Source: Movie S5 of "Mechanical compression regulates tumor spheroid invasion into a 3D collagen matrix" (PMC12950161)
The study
The authors embed spheroids of human breast cell lines, malignant MDA-MB-231 or non-tumorigenic MCF10A, in 3.5 mg/ml type I collagen. They film them with or without a constant compressive load applied through a modified Transwell insert, following cells inside the spheroids and at their edges.

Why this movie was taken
It is the uncompressed control for MCF10A, labelled "Control - MCF10A" in the frames. One sentence of the supplied caption mentions MDA-MB-231 cells under compression, which conflicts with its title and the label and is probably a copying error. Single panel, epifluorescence, 20X objective, focused on the middle plane of one spheroid. Green is GFP in labelled cells, mixed about 1:20 with unlabelled cells, so most of the spheroid is dark. One image every 10 min for 16 h; the printed clock (hours:minutes) runs 00:00 to 16:00. Time zero is the start of imaging, about 2 h after the collagen set. No scale bar; control MCF10A spheroids average about 210 µm across.

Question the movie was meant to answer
How, if at all, do individual labelled cells move within an uncompressed MCF10A spheroid over 16 h?

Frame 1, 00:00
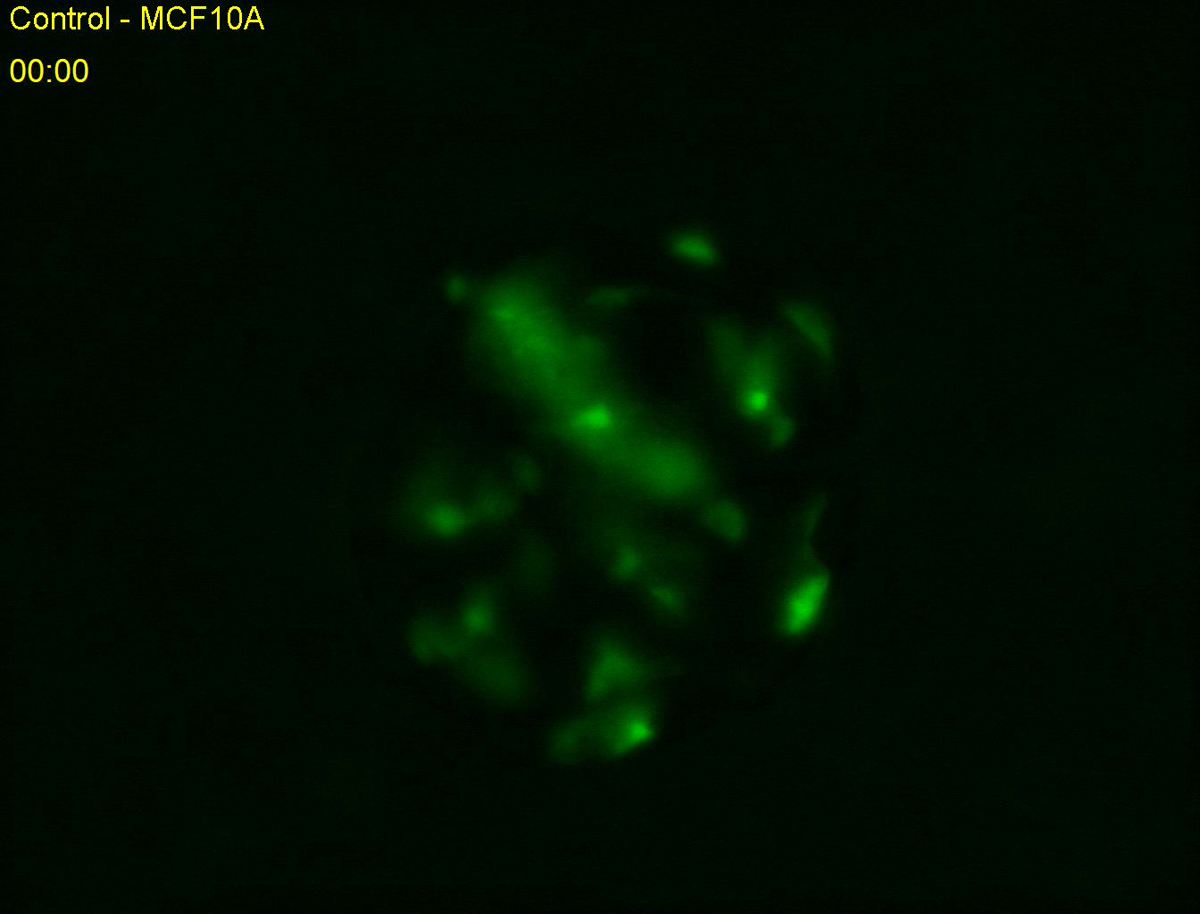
An MCF10A spheroid is a compact ball of non-tumorigenic mammary epithelial cells. In other work, these cells hold together through E-cadherin junctions tied to cortical actomyosin, while cells at the surface grip the surrounding collagen through integrins. To move inside such a ball, a cell must remodel its contacts and exchange neighbours, or the whole group must move together; MCF10A acini in basement-membrane gels are known to rotate coherently. With no load applied, this movie tests how much motion the tissue generates on its own. The sparse GFP cells act as tracers for their unlabelled neighbours, and GFP itself reports position and shape, not junctions or force.

About two hours after the collagen set, the labelled cells lie throughout a roughly round cell mass, and none is clearly out in the matrix, so there is no sign of invasion yet. Several cells near the margin are elongated along it, one with a thin tail following the edge, suggesting that surface cells spread along the boundary rather than pointing into the collagen. The broad, hazy band through the interior is probably several labelled cells at different depths, blurred by epifluorescence, not one giant cell. A single frame cannot say whether any of them are moving.

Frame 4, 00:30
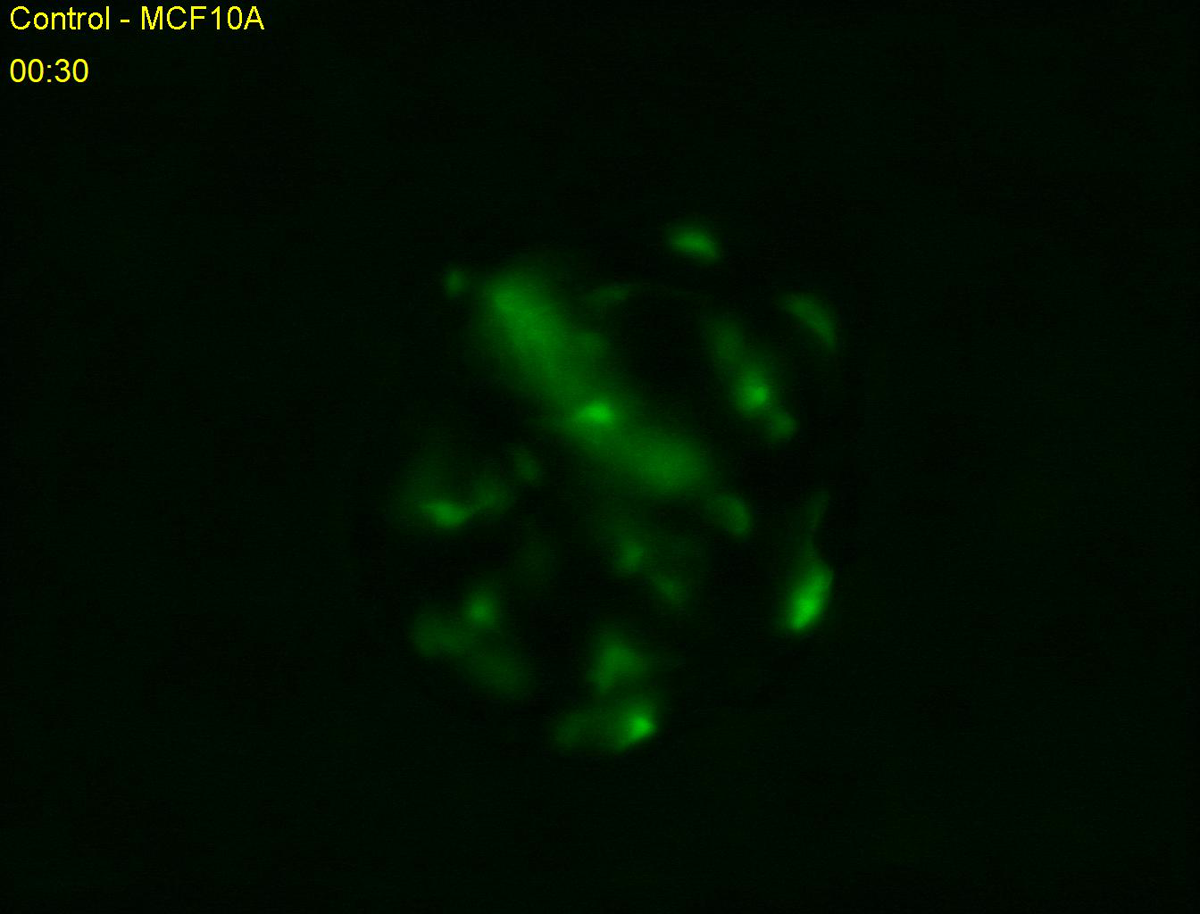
The MCF10A cells keep their neighbours over this half hour, and the tissue behaves as one cohesive body. Labelled cells on opposite sides and in the interior all shift by a similar small step in nearly the same direction, roughly 2 µm if this spheroid is of average size. Stage drift or a slight settling of the gel would explain this more simply than migration, and no rotation is yet clear above it.

Small shape changes do show within individual cells. One labelled cell toward the side opposite the bright tailed margin cell goes from a rounded spot to a flatter, more elongated profile, while the tailed cell stays stretched along the boundary. These could reflect cortical actomyosin reshaping cells in place, although a slight change in focus could do the same. No labelled cell visibly enters the collagen. Half an hour is too short to rule out slow neighbour exchange, which would appear as changing distances between tracers.

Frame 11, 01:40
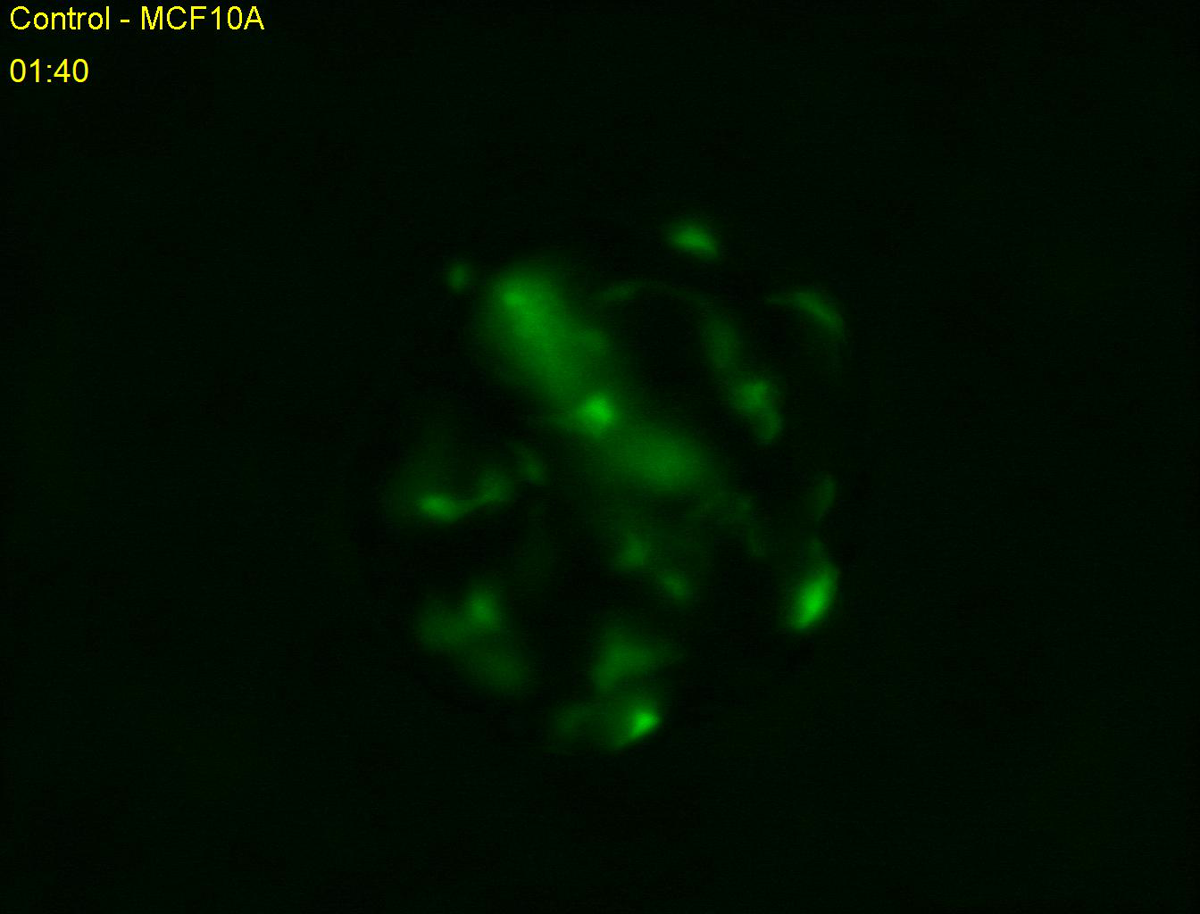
The MCF10A cells are remodelling their shapes while largely staying in place. Over 70 minutes most tracers keep their labelled neighbours and shift only a few micrometres, with no shared rotation. That is too short an interval to tell a jammed tissue from one that flows slowly.

The clearest change is in the labelled cell just beyond the inner end of the hazy band. It begins compact and rounded, loses that outline by about 01:00, and ends as a faint, thin, branching profile. It may be extending actin-driven protrusions between unlabelled neighbours, or sliding partly out of the focal plane; the dimming fits either. An interior cell nearer the margin also changes: its bright compact spot loses about a third of its peak brightness and spreads into a wider, textured body, as if flattening or leaving focus.

At the margin, one crescent-shaped cell thins and lengthens along the boundary, and the tailed cell's process narrows in the middle, leaving its far end as a separate spot. Both stay aligned with the edge, supporting spreading along the surface rather than invasion into collagen.

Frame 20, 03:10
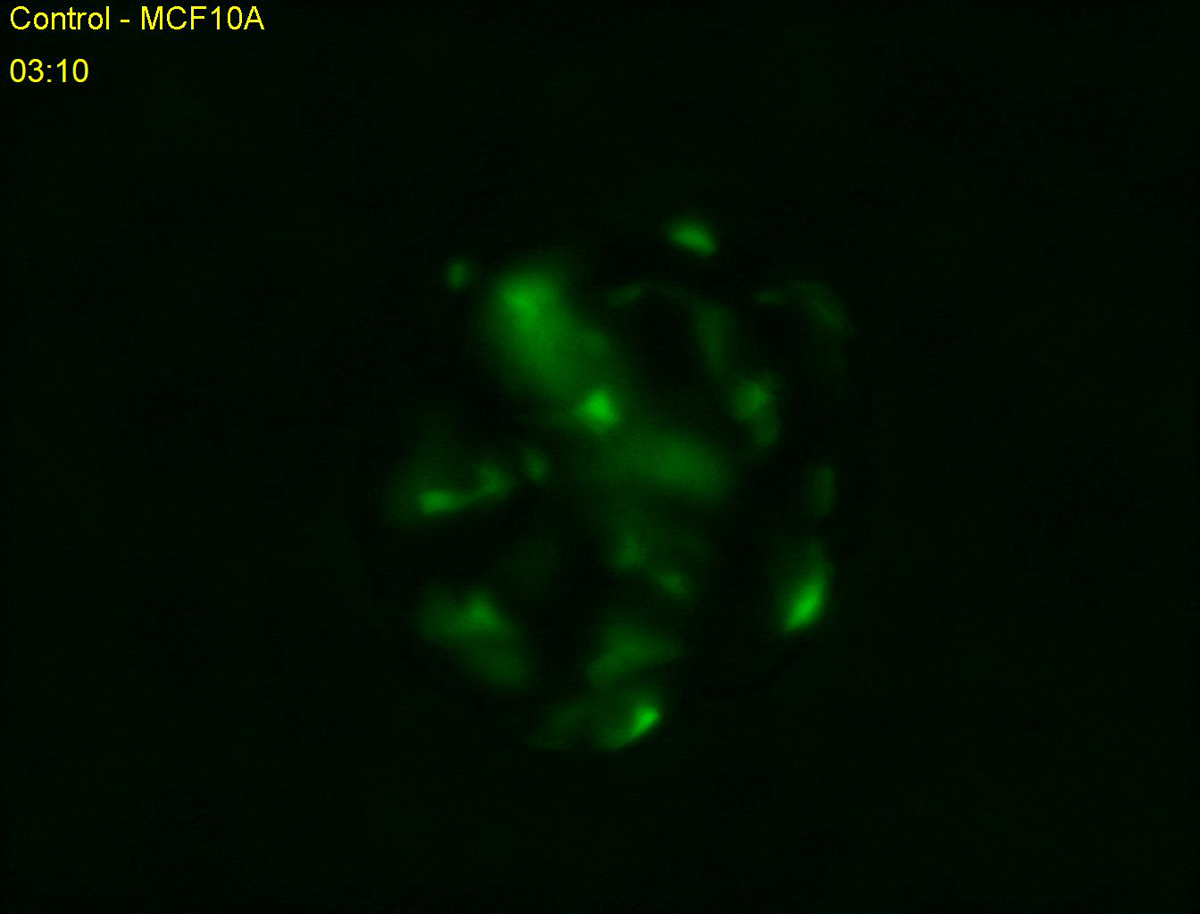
The MCF10A spheroid remains cohesive, with slow local rearrangement inside a mostly fixed arrangement of neighbours. Over 90 minutes most tracers hold their positions to within a few micrometres, and they show no common rotation.

The exception lies at the inner end of the hazy band. The faint branching cell there dwindles and is gone by about 02:40, which favours movement out of the focal plane over protrusion within it, although death or loss of GFP cannot be excluded. Meanwhile the neighbouring blurred cell or cells extend several micrometres toward that spot. They may be filling space the cell gave up, but a single plane cannot establish neighbour exchange.

At the margin, the tailed cell's body moves slightly inward and the link to its far spot fades, so the spot could be a retracting process or a separate cell. The crescent-shaped cell dims, while a cell at the opposite margin stretches further along the boundary. No labelled cell visibly invades the collagen.

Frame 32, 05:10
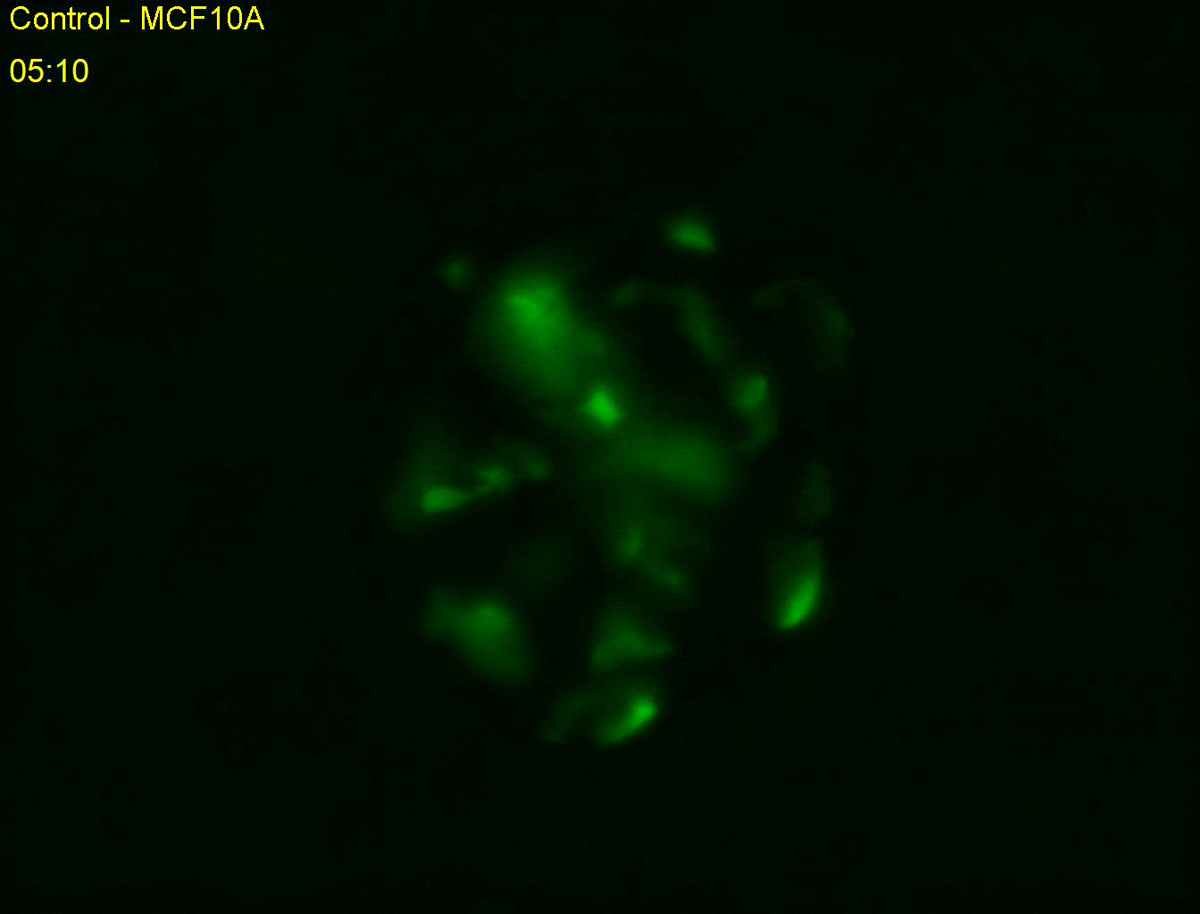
The MCF10A spheroid keeps the overall arrangement of its labelled cells while those cells change shape. Over two hours no tracer is seen to pass another, none enters the collagen, and there is no common rotation. This fits a crowded, slowly rearranging tissue, although most neighbours are unlabelled and their exchanges would not show.

Interior cells show the clearest activity. The bright compact cell midway along the hazy band gradually loses a faint side process and changes outline without leaving its place, as expected if it retracts a protrusion. On the flank opposite the tailed cell, a small separate spot flattens toward the elongated labelled cell beside it until the two nearly join, so cells there may be extending processes between unlabelled neighbours.

Marginal cells on both flanks of the lower half, including the tailed cell's side, draw inward by roughly 2–3 µm. Opposing directions argue against simple stage drift. Slight compaction by actomyosin tension through cell junctions is possible, but the opposite pole does not follow, and a small focus change could contribute.

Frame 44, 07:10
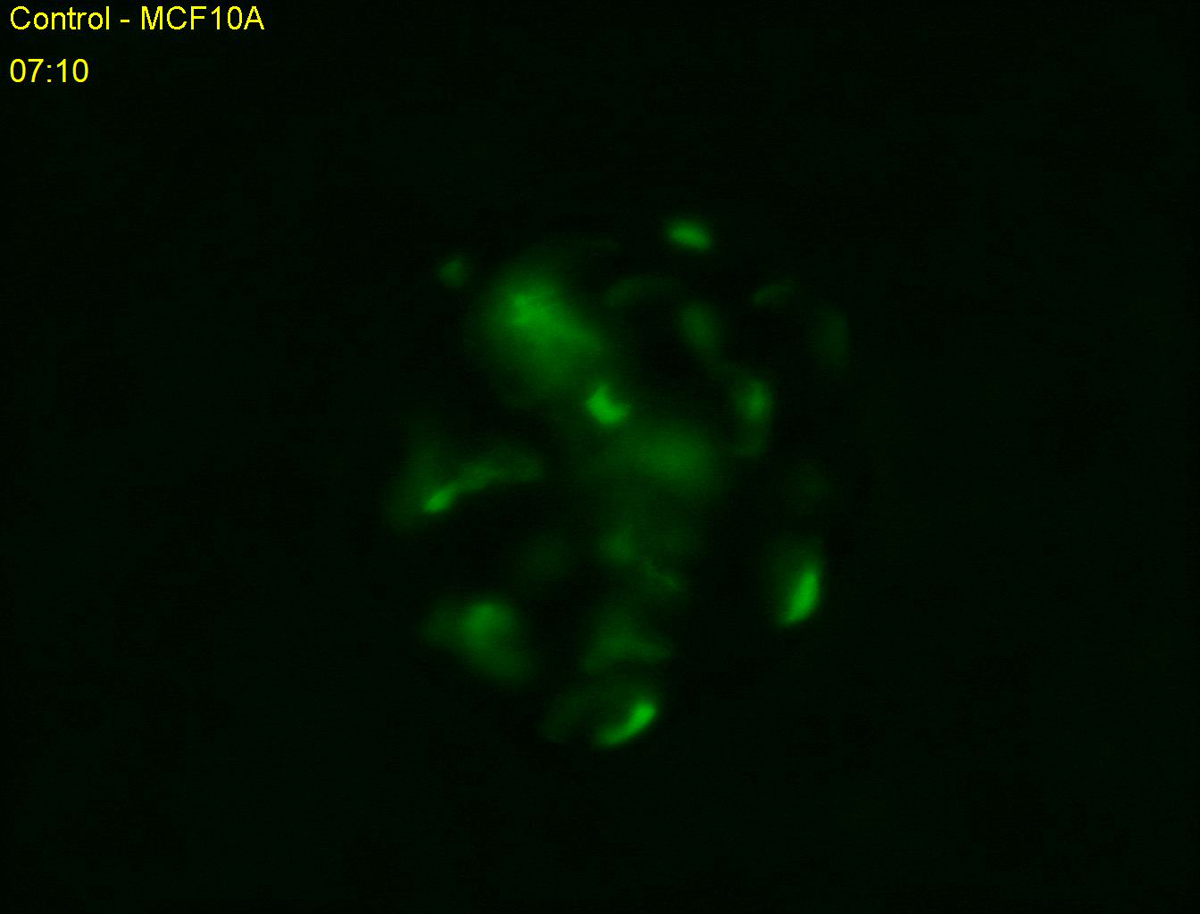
The MCF10A spheroid keeps its overall arrangement: over two more hours the tracers stay within a few micrometres of their places, with no shared rotation or entry into collagen. The inward drawing of the lower flanks does not continue, so it was not the start of sustained compaction.

Cell shape is still dynamic. The bright compact cell midway along the hazy band becomes notched, ending as a short crescent, perhaps because its cortex is remodelling or an unlabelled neighbour is pressing into it. Toward the bright polar cell, a thin arched process had linked a faint arc-shaped cell to an elongated interior cell. It breaks at about 06:10, and the interior cell shortens into an oval, as expected if it withdrew a process. On the flank opposite the tailed cell, the beaded profile beside the elongated cell smooths into a nearly continuous process, which fits extension or contact between two labelled cells.

Along the tailed cell's side, the crescent-shaped cell's arc breaks into two faint spots, and the tailed cell's far spot almost disappears. Thinning or retraction along the surface is possible, but movement out of focus fits equally well.

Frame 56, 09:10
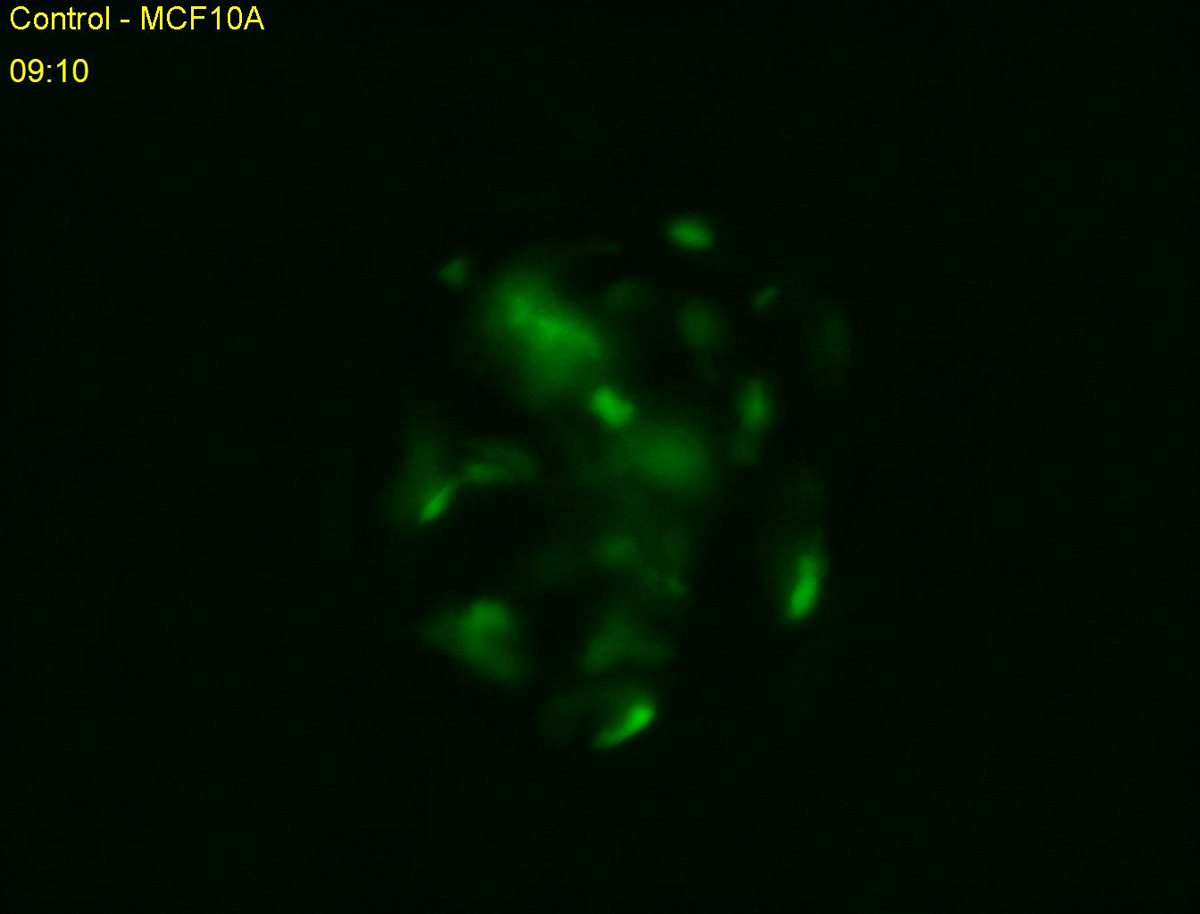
The MCF10A spheroid keeps its tracers in order, moving at most a few micrometres, while individual cells undo shape changes made earlier. The bright compact cell midway along the hazy band loses most of its notch by about 08:10 and remains a short block, shifting only about 3 µm. That recovery suggests a cell deforming within its space, through its own cortical actomyosin or a neighbour's passing push, rather than one squeezing into a new position.

On the flank opposite the tailed cell, the link between the elongated cell and the inner process narrows to a thin neck but does not part. The inner part opens into a faint arch above a brighter knot, so the two bodies are becoming distinct while still joined. On the tailed cell's side, a thin strand between two interior cells does fade away between about 07:50 and 08:50. Narrowing and loss of such strands fit retraction of protrusions, although tilting out of focus is possible. No labelled cell enters the collagen.

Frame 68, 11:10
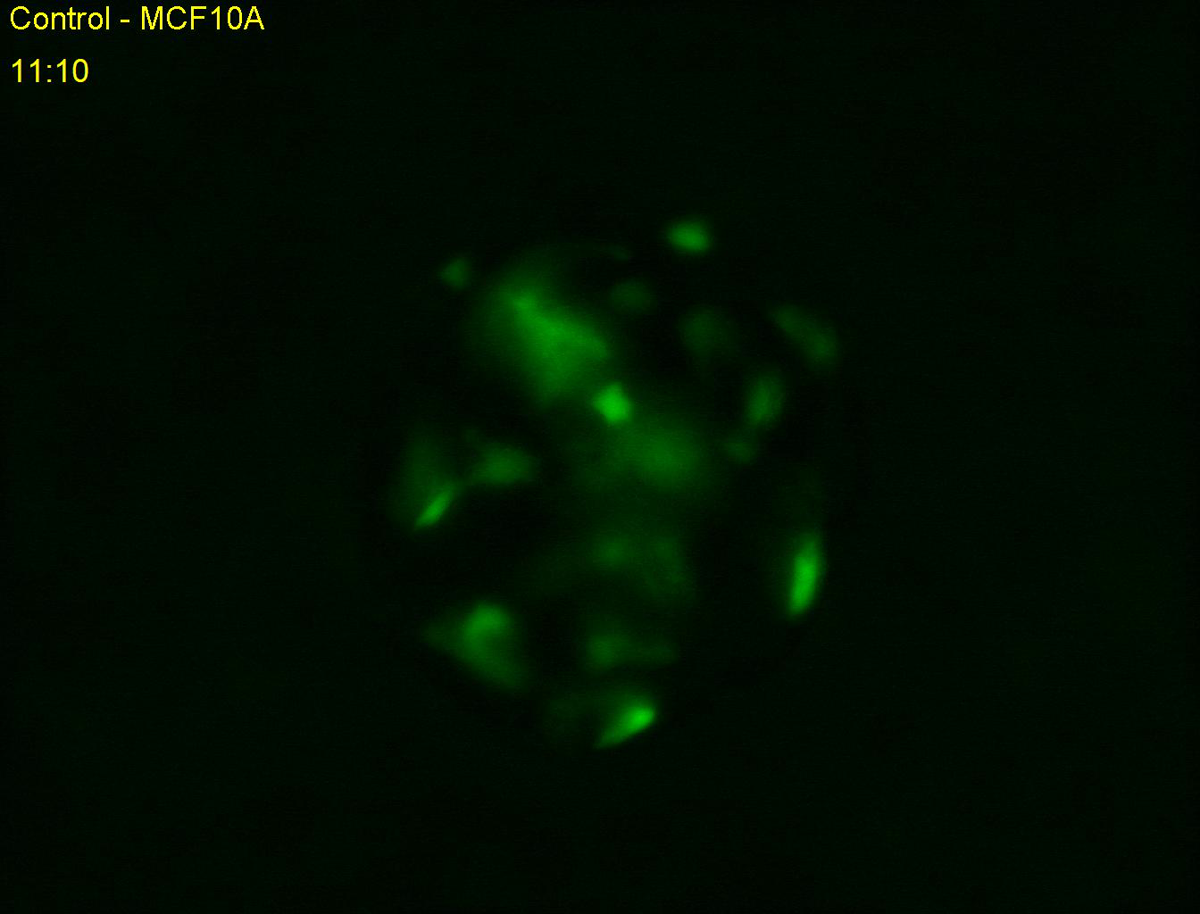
The MCF10A spheroid still holds its overall arrangement, with no common rotation or labelled cell entering the collagen, but its surface is less static than its core. At the margin beyond the tailed cell, the two faint pieces left when the crescent-shaped cell's arc broke come back together. Between 09:30 and 09:40 the small inner spot swings round toward the hazy outer piece, and by about 10:10 the two form one elongated body along the boundary. One surface cell probably stretched thin and then shortened again, returning to this plane, though two cells coming into contact would look the same.

The tailed cell itself creeps about 4 µm along the edge toward the bright polar cell. Just inside the rejoined body, an interior cell moves about 3 µm outward while its fainter inner partner moves a similar distance inward, so the two separate. On the opposite flank, the faint arch fills into a compact wedge, perhaps by retracting a process, and its neck to the elongated cell is thinner. The bright central cell stays in place, consistent with local slack near the edge and confinement deeper inside.

